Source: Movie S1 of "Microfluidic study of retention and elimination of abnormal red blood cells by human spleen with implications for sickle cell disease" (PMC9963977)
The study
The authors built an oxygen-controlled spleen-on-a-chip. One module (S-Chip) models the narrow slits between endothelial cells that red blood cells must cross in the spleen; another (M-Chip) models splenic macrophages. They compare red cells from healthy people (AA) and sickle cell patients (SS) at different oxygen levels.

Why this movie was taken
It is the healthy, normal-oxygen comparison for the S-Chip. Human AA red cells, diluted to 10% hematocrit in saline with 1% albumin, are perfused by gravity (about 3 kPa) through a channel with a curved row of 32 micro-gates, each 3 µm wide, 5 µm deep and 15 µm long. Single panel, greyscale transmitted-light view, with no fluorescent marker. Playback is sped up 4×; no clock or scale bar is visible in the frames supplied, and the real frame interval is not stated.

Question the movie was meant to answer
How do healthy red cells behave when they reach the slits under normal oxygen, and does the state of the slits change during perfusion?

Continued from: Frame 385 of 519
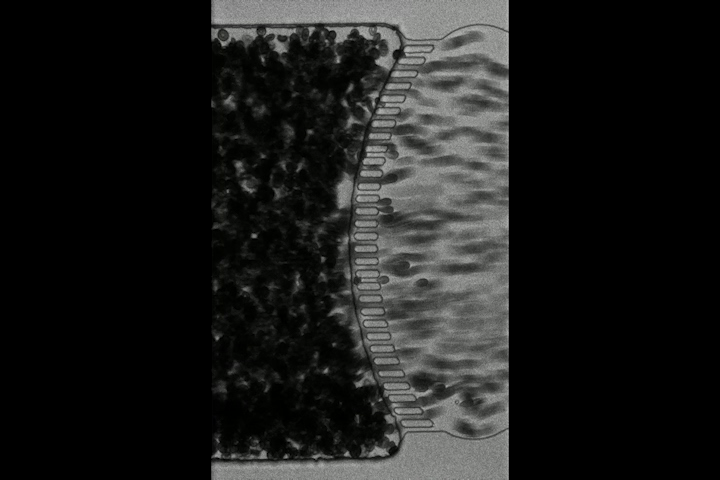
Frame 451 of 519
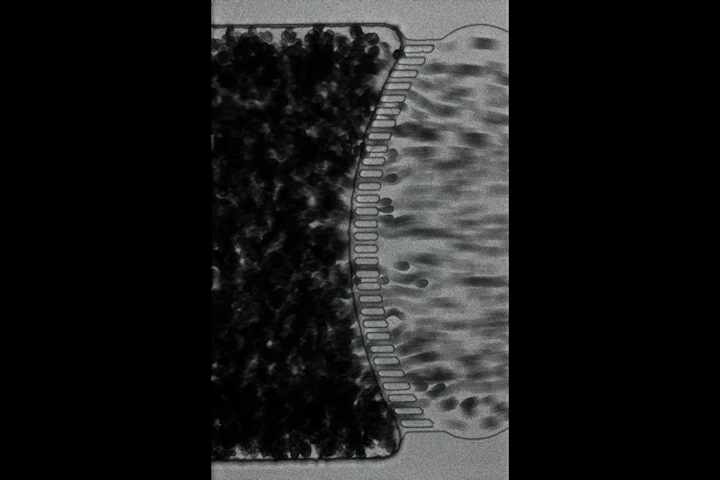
Retention stays near its plateau while healthy cells keep crossing. The exit-held cells above the middle, the trio below it and the lower pair remain essentially in place, and the far-displaced cell has not advanced further, so whatever holds them still balances drag. Four slits pass no cells throughout: an outermost upper one, the two with entrance bodies behind exit-held cells, and the one behind the lower pair. Retention is still being exchanged among the upper gates, though. The gate long obstructed by the small body began passing some cells again near frame 398, while another has been pale since about frame 435. Near the lower end, the tailed cell reappears when followers clear, so it was still held beneath the blur.

One new feature dates from about frame 431, three gates below the plugged slit of the trio: a pale, cell-free patch just past a pillar's end. The patch stays put while the dark arch around it changes between frames, so the arch is probably made by passing cells bending around it. A nearly haemoglobin-free ghost or another transparent particle could be stuck there; a pocket of slow fluid is also possible.

Upstream, cells have refilled the pocket above the middle, supporting a temporary supply gap. Although the crowd now reaches closer to the gates, streaks leave nearly the whole row, so proximity does not mean jamming.

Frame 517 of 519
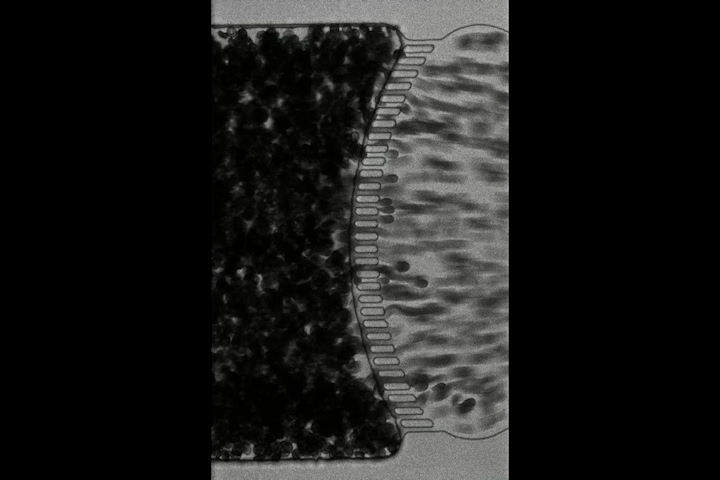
The healthy cells stay on nearly the same plateau: the dense stream keeps crossing while a small set of cells stays held. The exit-held cells above the middle, the trio below it with its entrance body, and the lower pair are essentially unmoved.

One more slit has dropped out. Two gates below the trio's plugged slit, an irregular, partly transparent body reached the mouth near frame 470, and no cells have passed since. No dark plug is visible inside, so whatever blocks it is probably not rich in haemoglobin. Cells from the gates on either side bend into the space ahead of the closed slits, as expected if neighbouring flow fills in. The pale upper gate seen last time carried cells again almost at once, leaving five of 32 slits passing none.

The pale patch past the pillar's end persists, and cell after cell arches around it, so a nearly transparent obstacle stuck there fits better than one folded cell. Near the lower end, the tailed cell is briefly seen joined to the ring-like particle by a drawn-out neck, direct evidence that a surface attachment can tether a healthy cell.

Overall, most oxygenated AA cells deform and pass. The slits change through local hold-ups: adhesion or tethering at exits, and longer-lasting plugs at entrances. Several do not reverse, but there is no row-wide clogging.

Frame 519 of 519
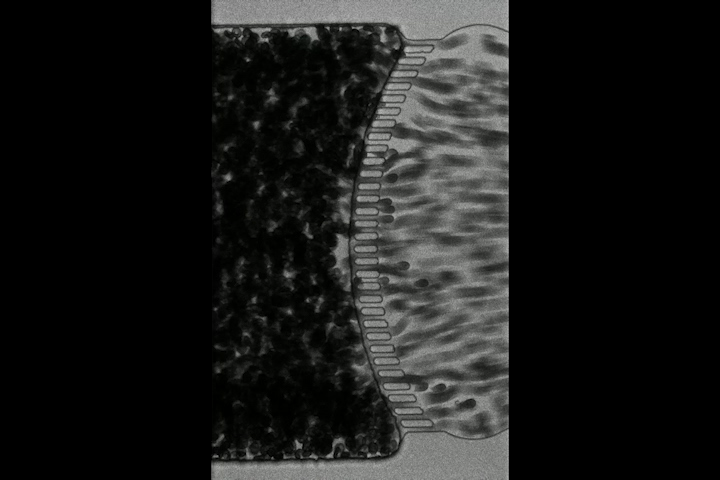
The healthy stream and its small held set finish unchanged in this last, very brief interval, which shows which slits are shut to cells. Five stay pale inside, at least over most of their length, whereas most others are greyed by haemoglobin-rich cells passing through: an outermost upper slit, the one behind the uppermost exit-held cell, the one with the entrance body in the trio, one two gates below it, and the one behind the lower pair. Few or no cells are therefore crossing these, although saline could still seep past. A streak from the gate just below the uppermost held cell curls across that slit's mouth, as expected if its own outflow is low.

The other established cells stay put, and the lower pair looks slimmer as followers clear. Most of the curved outline beside the tailed cell has gone, so it was probably a passing follower. The small ring remains, and the cell's tail still points to it.

A small cell-poor pocket has opened before gates near the middle, so the dense crowd is still being drawn through, not jamming. Five closed slits among 32 leave ample alternative paths.

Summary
The S-Chip isolates the mechanical part of splenic filtration: red cells must fold or elongate through rigid 3 µm slits, without endothelium or macrophages. Real intervals are not stated, so times are frame numbers.

At frame 1 all gates were clear. By frame 21 healthy AA cells were streaming through, most within about a frame. From frames 21 to 71 several were held, mainly at or beyond slit exits; flow diverted to other gates, and one held cell was released by frame 39. One cell stalled along a slit wall from about frame 43, let others slip past, and had crept to the exit by frame 121. A dark cluster, probably several red cells, filled a slit from about frame 241 and cleared near frame 269. Meanwhile slits began to exclude cells altogether: the one behind the lower pair from about frame 91, an outermost upper one from about 121, and two capped at their mouths by round bodies near frames 266 and 309. Another followed near frame 470. Others closed for a while and reopened. At frame 519 five of 32 slits passed few or no cells, while streaks still left most of the row. The upstream crowd darkened greatly but kept flowing.

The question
Most oxygenated AA cells deform and cross quickly, and the row stays largely open. Slit state does change during perfusion, locally and in two ways: cells are held at exits while their slits mostly still conduct (frames 37 and 51), and a slowly growing minority of slits stops passing cells, from none at frame 71 to five at frame 519. Some closures reverse within tens of frames. There is no row-wide clogging, and no visible loss of throughput: downstream streaks keep nearly the same length while the downstream haemoglobin signal rises to the end.

The movie answers the question clearly in qualitative terms, but only partly in quantitative ones. Fast cells blur, crowding hides the entrances, and without a clock I cannot give transit times or retention rates. It is one run, with no SS or low-oxygen comparison here.

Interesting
1. Several cells are held after crossing, some beyond the pillars (frames 51–519). One moved about 20 µm out from a pillar's end, slowing to a stop. When slits behind two exit-held cells were capped (near frames 266 and 309), the cells drew back by about 2.5 and nearly 1 µm, and another was seen joined by a neck to a stuck particle (frame 514). An elastic tether or adhesion therefore fits better than jamming, so exit-side retention may not measure stiffness. I am confident of the holding and recoil, less so of the molecular attachment. Membrane dye and stronger surface passivation would help.

2. The longest closures mostly begin at slit entrances, and two are clearly capped by compact bodies about 5 µm across. They may be spherocyte-like red cells with little spare membrane, white cells or debris; some blockers look nearly transparent. I am confident that cells stop passing, but not of what blocks them. White-cell depletion, a nuclear dye and density-separated young and old cells would test this.

3. The upstream crowd becomes far denser than at frame 37. Slits may pass plasma-like fluid faster than cells, or cells may settle in a deeper chamber; supply could also have risen. The cause is uncertain. Compare hematocrit on both sides and at the inlet, with density-matched medium.

